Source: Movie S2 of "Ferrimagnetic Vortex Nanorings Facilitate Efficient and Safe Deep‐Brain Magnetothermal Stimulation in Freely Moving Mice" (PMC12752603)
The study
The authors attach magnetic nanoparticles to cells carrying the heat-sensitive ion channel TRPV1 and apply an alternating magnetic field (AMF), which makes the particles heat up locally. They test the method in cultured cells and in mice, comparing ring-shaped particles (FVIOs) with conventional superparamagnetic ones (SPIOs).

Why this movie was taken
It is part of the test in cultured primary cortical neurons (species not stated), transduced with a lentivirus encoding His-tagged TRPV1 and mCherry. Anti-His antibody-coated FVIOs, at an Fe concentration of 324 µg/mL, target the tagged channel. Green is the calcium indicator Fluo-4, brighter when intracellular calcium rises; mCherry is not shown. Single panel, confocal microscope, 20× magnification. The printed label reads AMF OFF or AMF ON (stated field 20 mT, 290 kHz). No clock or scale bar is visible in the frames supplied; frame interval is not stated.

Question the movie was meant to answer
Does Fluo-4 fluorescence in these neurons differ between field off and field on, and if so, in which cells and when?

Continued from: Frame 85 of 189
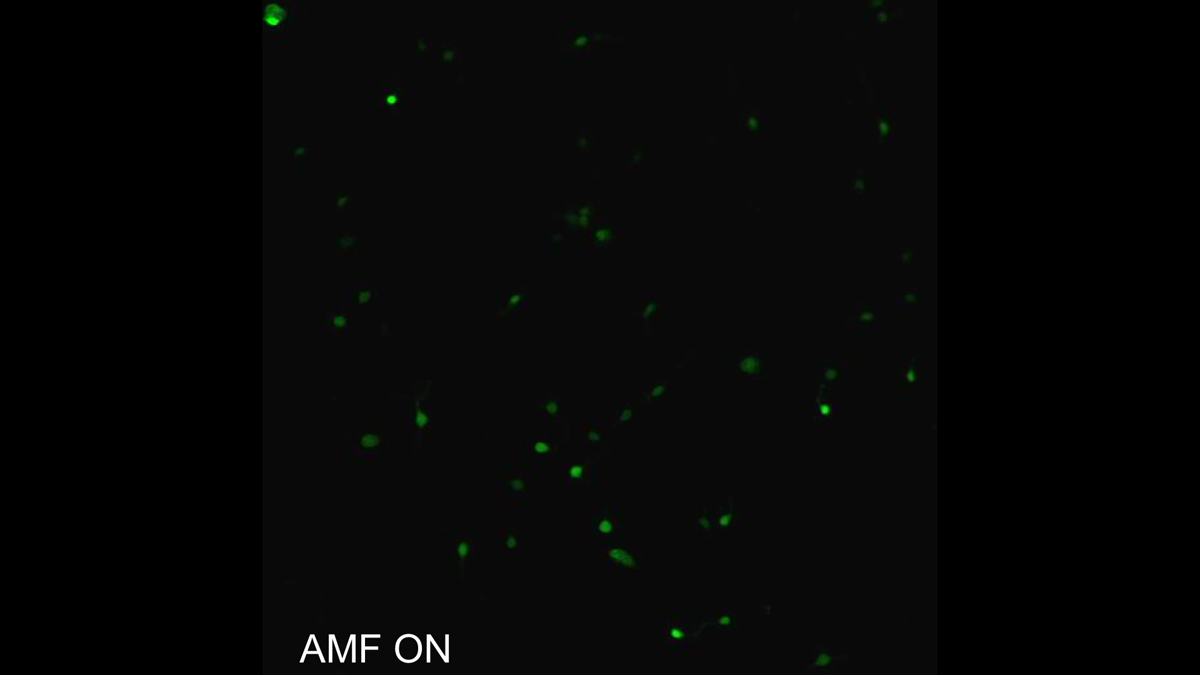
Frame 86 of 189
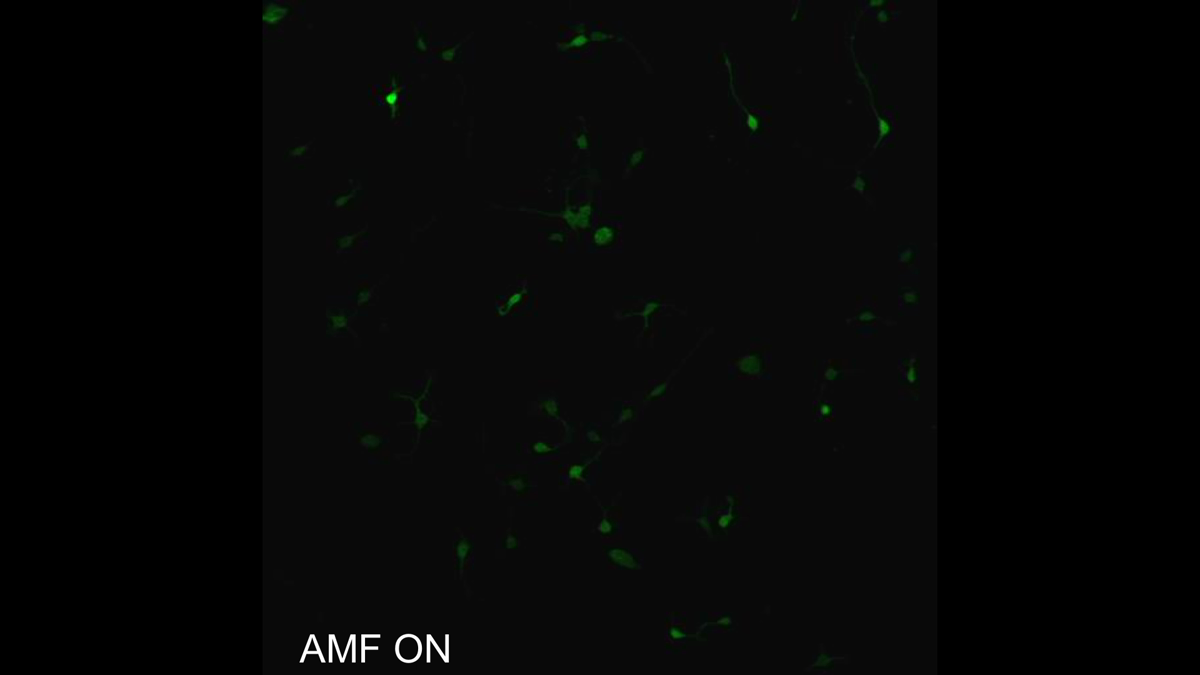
The neurons probably keep their calcium steady over this step, while their fine processes come back into view. Fluo-4 now fills the forked cell's dendrite-like branches, the long processes of the upper-right neurons and the hooked process of the bright bipolar cell. Neurites cannot grow this far in one frame, and calcium entry through TRPV1 would not be expected to reveal processes on nearly every neuron while many somata, such as those in the lower groups, dim. The focal plane has most likely dropped to the substrate, where neurites adhere. The upper-left corner cell loses its bright spots and looks flatter, so those spots probably lay high in a rounded cell.

The responder in the lower-right pair dims together with its partner and still outshines it by about as much as before. Its short process reappears along with the other neurites. The two cells therefore respond to focus in the same way, which makes the partner a fair control and supports a real calcium rise in the responder.

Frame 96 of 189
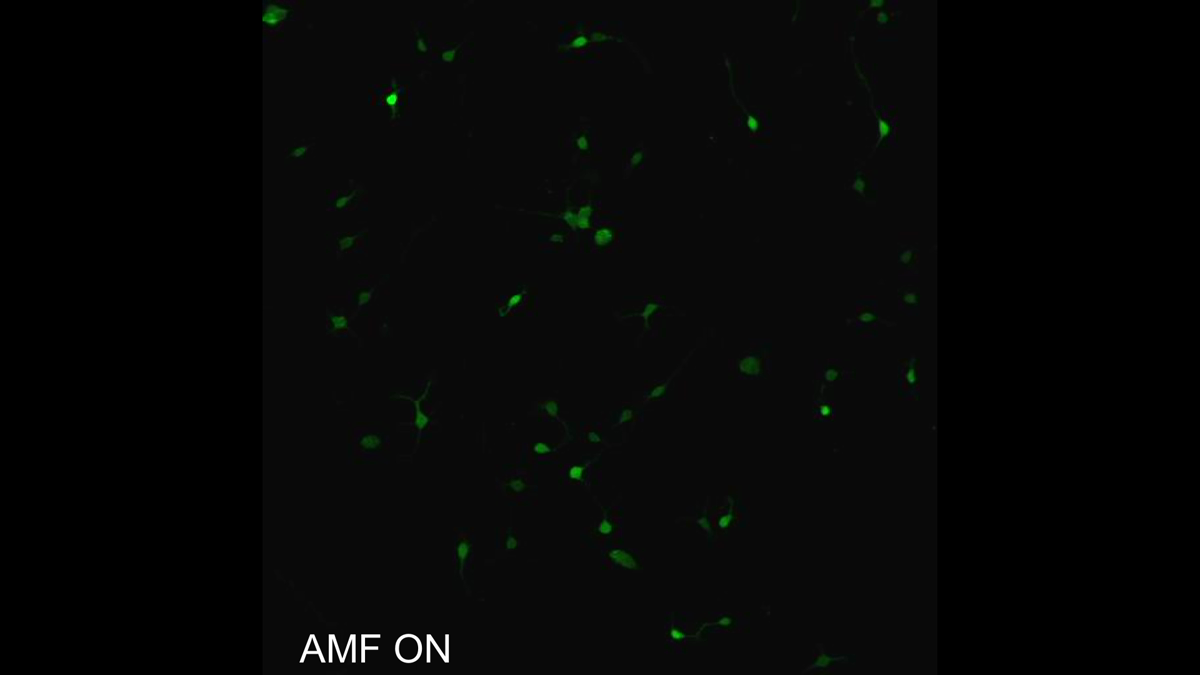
Many somata brighten gradually over this interval, mostly because the focal plane is returning to them, but a few neurons gain more than focus explains. The lower-central neurons, the forked cell and the presumed glial ovals brighten over several frames only to about the level they had before the plane moved at frame 70. Meanwhile the long processes of the upper-right neurons fade and the upper-left corner cell regains its bright patch. That pattern fits a plane rising slowly back through the cell bodies.

The lower soma of the central cluster is different. It climbs to about twice its field-off Fluo-4, well above its level before the blackout, while the two somata touching it only return to theirs. This is the same neuron that went through a calcium transient just after the field came on, so it has probably started a second rise. A small upper-central neuron also reaches about 1.5 times its field-off level for the first time. TRPV1 opening, recovering and reopening would allow a second rise, but so would spontaneous activity.

The responder in the lower-right pair stays more than four times its own baseline, so its calcium remains raised. The gains appear in separate cells without an order along connecting neurites, giving no sign of synaptic spread.

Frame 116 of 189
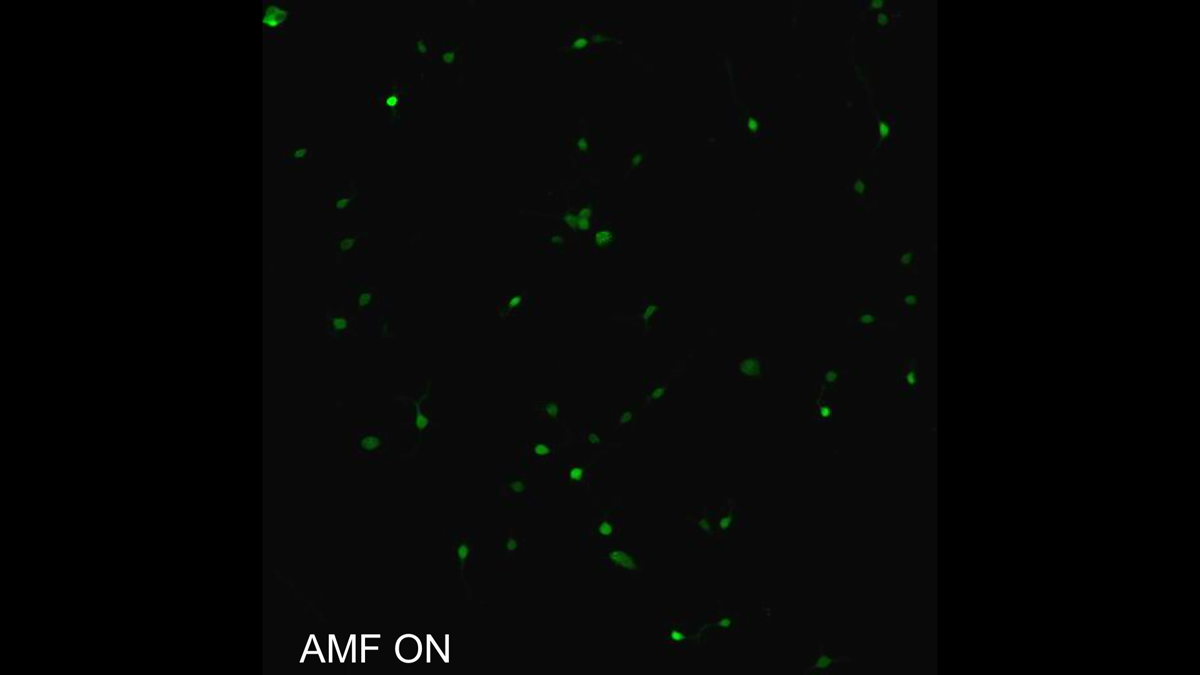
A few separate neurons hold or gain calcium under the field while the strongest responder starts to lose some. The lower soma of the central cluster stays near twice its field-off Fluo-4, with its touching neighbours at or below baseline. Two dim neurons at the right edge brighten, one from about 1.5 to 1.9 times its field-off level and the one above it from about 1.1 to 1.5. In the lower-right pair, the responder slips from about 4.3 to 3.5 times its baseline although its partner does not fall, so clearance or channel desensitisation has probably begun to outweigh entry.

Most other somata change little, and their outlines become rounder and more compact as the forked cell's branches, the bipolar cell's hook and the upper-right processes fade over many frames. The focal plane is probably still rising from the substrate into the cell bodies, because retraction would be unlikely to thin so many unconnected neurons' processes while their somata stay in place. Focus may add to the right-edge gains, but it cannot readily make one cell of a touching group bright.

These staggered changes fit patchy TRPV1 expression and nanoring binding better than a uniform warming response. Spontaneous activity remains possible.

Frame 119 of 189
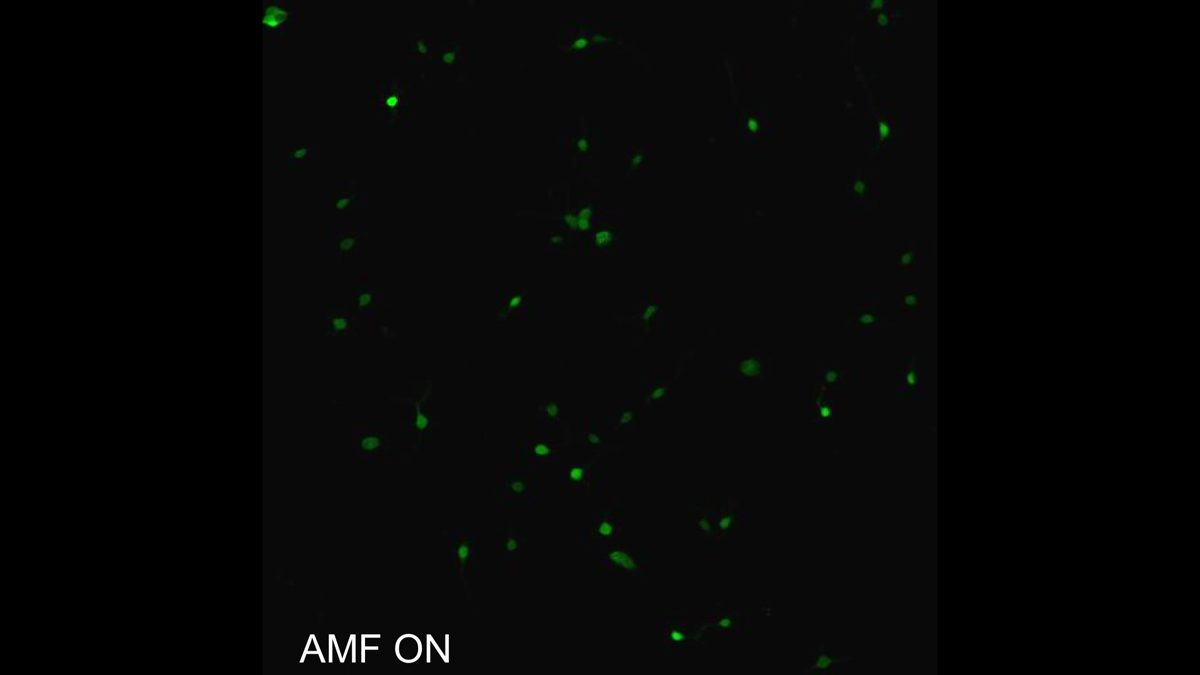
The neurons did not visibly change their calcium over these few frames, with the field still on. Somata in the lower-central group, the central cluster and the lower-edge pair hold their Fluo-4 levels to within flicker, and the responder in the lower-right pair stays brighter than its partner without climbing or recovering. Only the forked cell's branches grow slightly fainter while its soma stays steady, which continues the slow focal rise rather than showing calcium falling in its dendrites.

The large oval cell below the central cluster keeps a patchy Fluo-4 pattern that barely shifts from frame to frame. Local calcium release would be expected to flicker, so the patches are more likely dye held in, or excluded from, organelles. If TRPV1 is passing calcium in these cells, clearance must be matching entry, or the influx is too small for Fluo-4 to report.

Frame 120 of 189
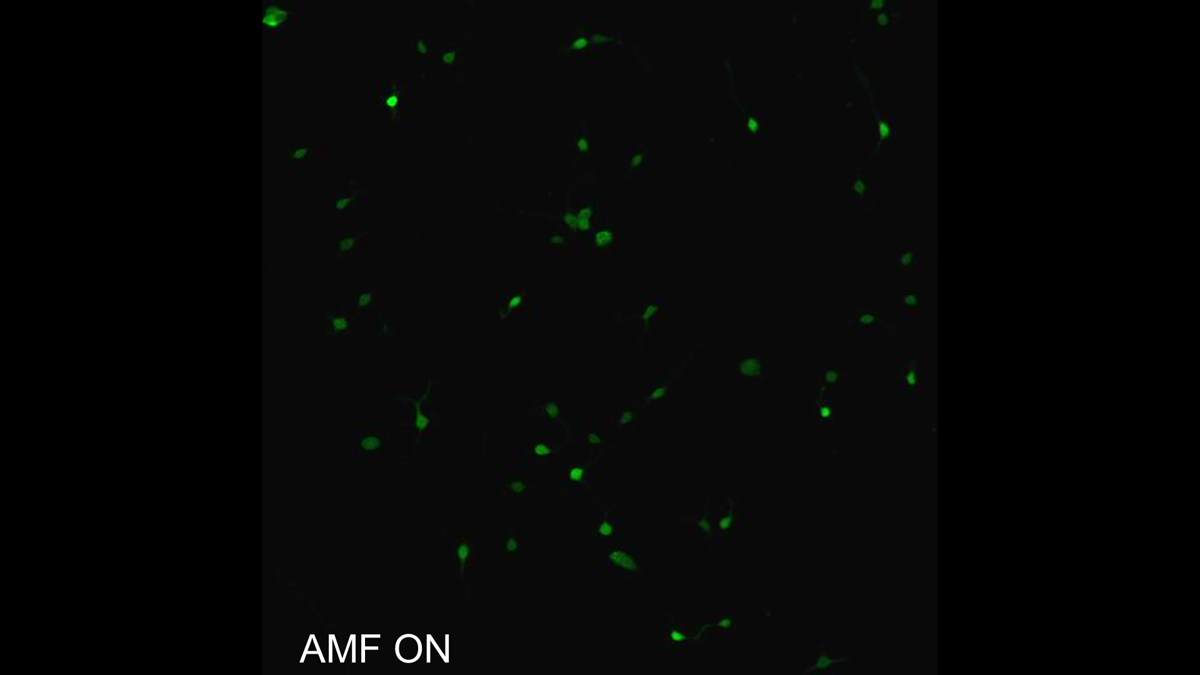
The neurons probably keep their calcium essentially unchanged over this step, while Fluo-4 outlines their processes again. The forked cell's branches, the upper-right neurons' long processes and the neurite joining the lower-edge pair all sharpen together. Most somata change by only a few per cent, and the responder in the lower-right pair still outshines its partner.

TRPV1 calcium entry would not be expected to light up neurites on so many separate cells in one step. The neurites therefore persisted while they were faint, which argues against retraction or heat damage to the processes during the field.

The somata that do change do so in opposite directions: the tall upper-left corner cell dims while the bipolar cell and two small upper-central neurons brighten by a fifth or more. A plane stepping back down toward the substrate would do exactly this, and it fits the slow focal rise of the preceding frames. The upper-central pair gains the most, but one focus step is too weak a basis for calling that a calcium response. No recruitment is visible.

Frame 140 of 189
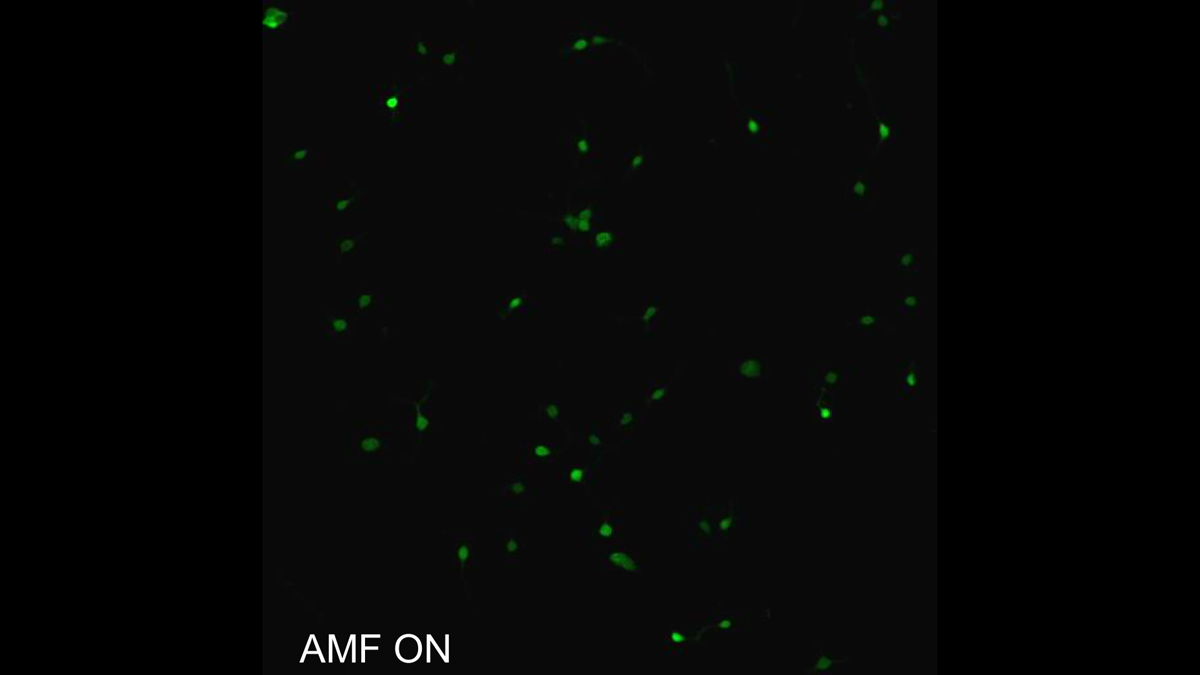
More neurons take on calcium in this interval, each on its own schedule. Two small neurons in the upper-central field, which sit apart from the central cluster, brighten: one peaks near 2.5 times its field-off Fluo-4 around frame 133 and eases to about 2.1, and the other climbs steadily from about 1.4 to 1.85. The dimmer of the two top-edge neurons rises to about 1.75 times its field-off level by frame 130 and then starts to fall. A neuron near the right edge climbs to nearly twice its field-off level. Most other somata stay flat, so a general focus or dye effect does not explain these gains, and in earlier views at other focal heights the two upper-central neurons and the top-edge one never came close to these levels.

The responder in the lower-right pair stays far brighter than its partner but declines further, to about 3.2 times its field-off level from a peak near 4.6. Brighter cells in the field show that its signal has headroom, so this is probably a genuine slow loss of calcium rather than dye saturation hiding a plateau. Continued warming with partial TRPV1 desensitisation would fit, as would recovery from spontaneous calcium loading.

Neurites on the forked cell, the bipolar cell and the lower group sharpen around frame 123, then fade again while their somata stay in place, which is the focus cycle seen before. No soma visibly swells or fragments, so there is no sign of overt calcium-overload or heat injury at this resolution.

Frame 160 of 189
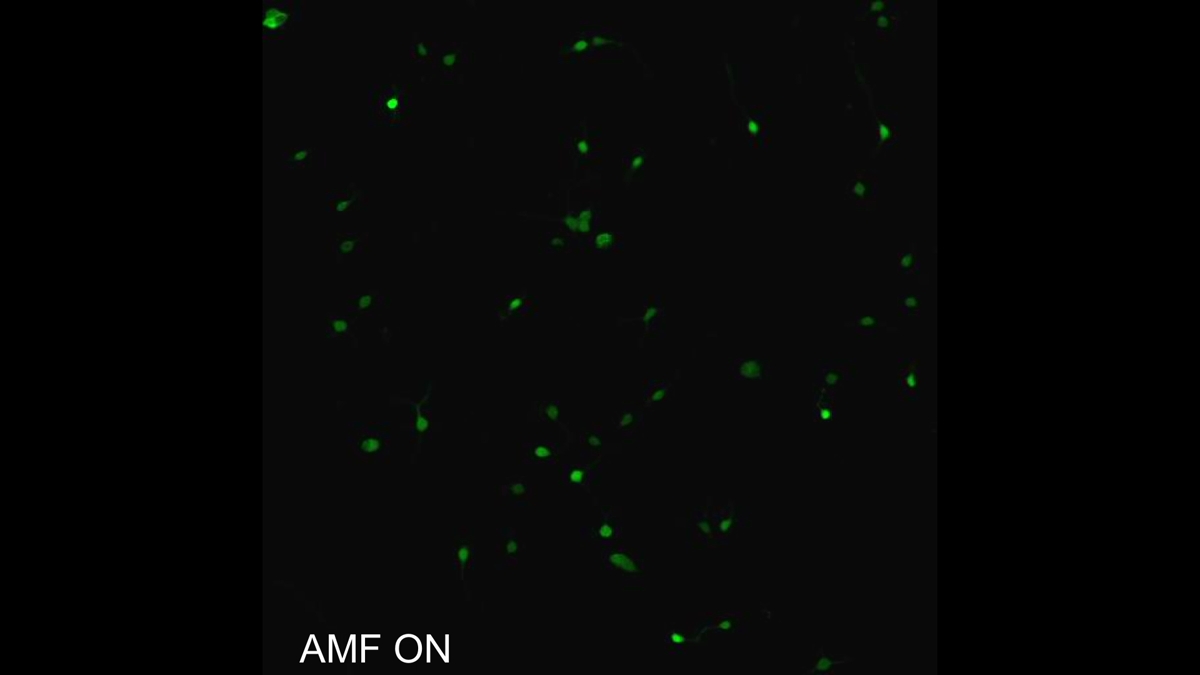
Calcium rises further in several neurons as the field stays on, so recruitment is continuing late. The two small upper-central neurons reach nearly three times their field-off Fluo-4 around frame 150, then ease. A right-edge neuron climbs to about 2.5 times and the dimmer top-edge neuron peaks a second time near 2, then falls. The large oval, possibly glial cell beside the forked neuron brightens mainly at one end, where Fluo-4 passes twice its field-off level, so its calcium or dye is changing locally. Most remaining somata stay within about a third of baseline.

Heat in the medium should accumulate the longer the field runs, so slow warming bringing one cell after another to TRPV1 threshold would fit this staggered order. It also fits cells accumulating calcium spontaneously or through stress, and nothing here marks which cells carry channel and nanorings.

The responder in the lower-right pair remains far brighter than its partner, though below its peak.

Between frames 146 and 149 neurites sharpen on many separate neurons, including the bipolar cell's hook and the fibre through the lower-central group, then fade while somata barely change overall. The change takes several frames and dims the tall corner cell, so it is a focal movement. It contributes to the jump of the upper neurons over the same frames, but they remain well above field-off levels after the neurites fade.

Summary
Cultured neurons normally hold cytosolic calcium low. Here, heated nanorings bound to TRPV1 should open the channel and admit calcium, which Fluo-4 reports. The culture was quiet through nine field-off frames, and the field came on at frame 10. No abrupt culture-wide response followed. Instead, individual neurons rose at different times. The lower soma of the central cluster began to rise within a few frames of field onset, peaked near 2.4 times its field-off level around frame 37 and declined; the left soma touching it followed with a smaller rise. One neuron of the lower-right pair left baseline near frame 35, reached about 4.5 times by frame 61, held until the nineties and then slipped to about 3.4 times by frame 160, while its partner stayed dim. From about frame 90 the central-cluster neuron rose again, and two small upper-central neurons, some right-edge neurons, a top-edge neuron and a left-hand oval cell followed, reaching about 2 to 3 times.

Small focus movements recurred throughout: neurites sharpened as somata dimmed, and the reverse. The blackout at frame 84 reversed at frame 85 and was almost certainly a focal jump rather than calcium loss. Images end at frame 160; the remaining frames carry no cells.

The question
The movie answers it partly. Fluo-4 does differ between field off and field on, in a minority of cells. None of 45 traced somata exceeded 1.15 times its mean before the field. By the end, in views matched for focus, 12 stood above 1.45 times, while the typical soma was about 1.2 times, a change focus can mimic. Onsets are spread from frame 10 to about frame 150. The first follows the field closely, but the rest are late and scattered. The off period is short, the field never goes off again on screen, and this movie contains no mCherry, particle-free or channel-blocked comparison, so TRPV1 is not established as the cause. The companion movie of a denser culture shows similar scattered, staggered rises after field onset, also without a particle-free control. Without a frame interval, delays cannot be given in seconds.

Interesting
1. Adjacent neurons diverged: in the lower-right pair one gained calcium while its partner stayed dim, and in the central cluster two of three touching somata rose. Unequal TRPV1 expression or nanoring binding could explain this, as could spontaneous activity or stress; the later rise of the second cluster cell could also be spread through contact. The divergence is nearly certain, the cause unknown. Imaging mCherry and bound particles in the same cells, then adding capsazepine, would test it.

2. Two neurons handled calcium differently under one field: one ran through a transient and a second rise, the other held high and declined only slowly. Mouse TRPV1 desensitises to heat with a time constant near 17 s (PMC6513986), so the long plateau could mean weak influx, voltage-gated entry or poor clearance. I am confident of the time courses, not the mechanism. Switching the field off, removing external calcium and blocking voltage-gated channels would separate these.

3. Several neurons rose only late. In another magnetothermal study of TRPV1 neurons, 87% fired within 5 s of field onset, and heating of the objective required focus correction (PMC5779110). Late, staggered onset could reflect slow bulk warming, accumulating stress or spontaneous activity. I am fairly sure the largest late rises are not focus, because no earlier focal plane made those cells so bright. A long field-off recording, a thermometer dye and a calcium-insensitive reference dye would tell.

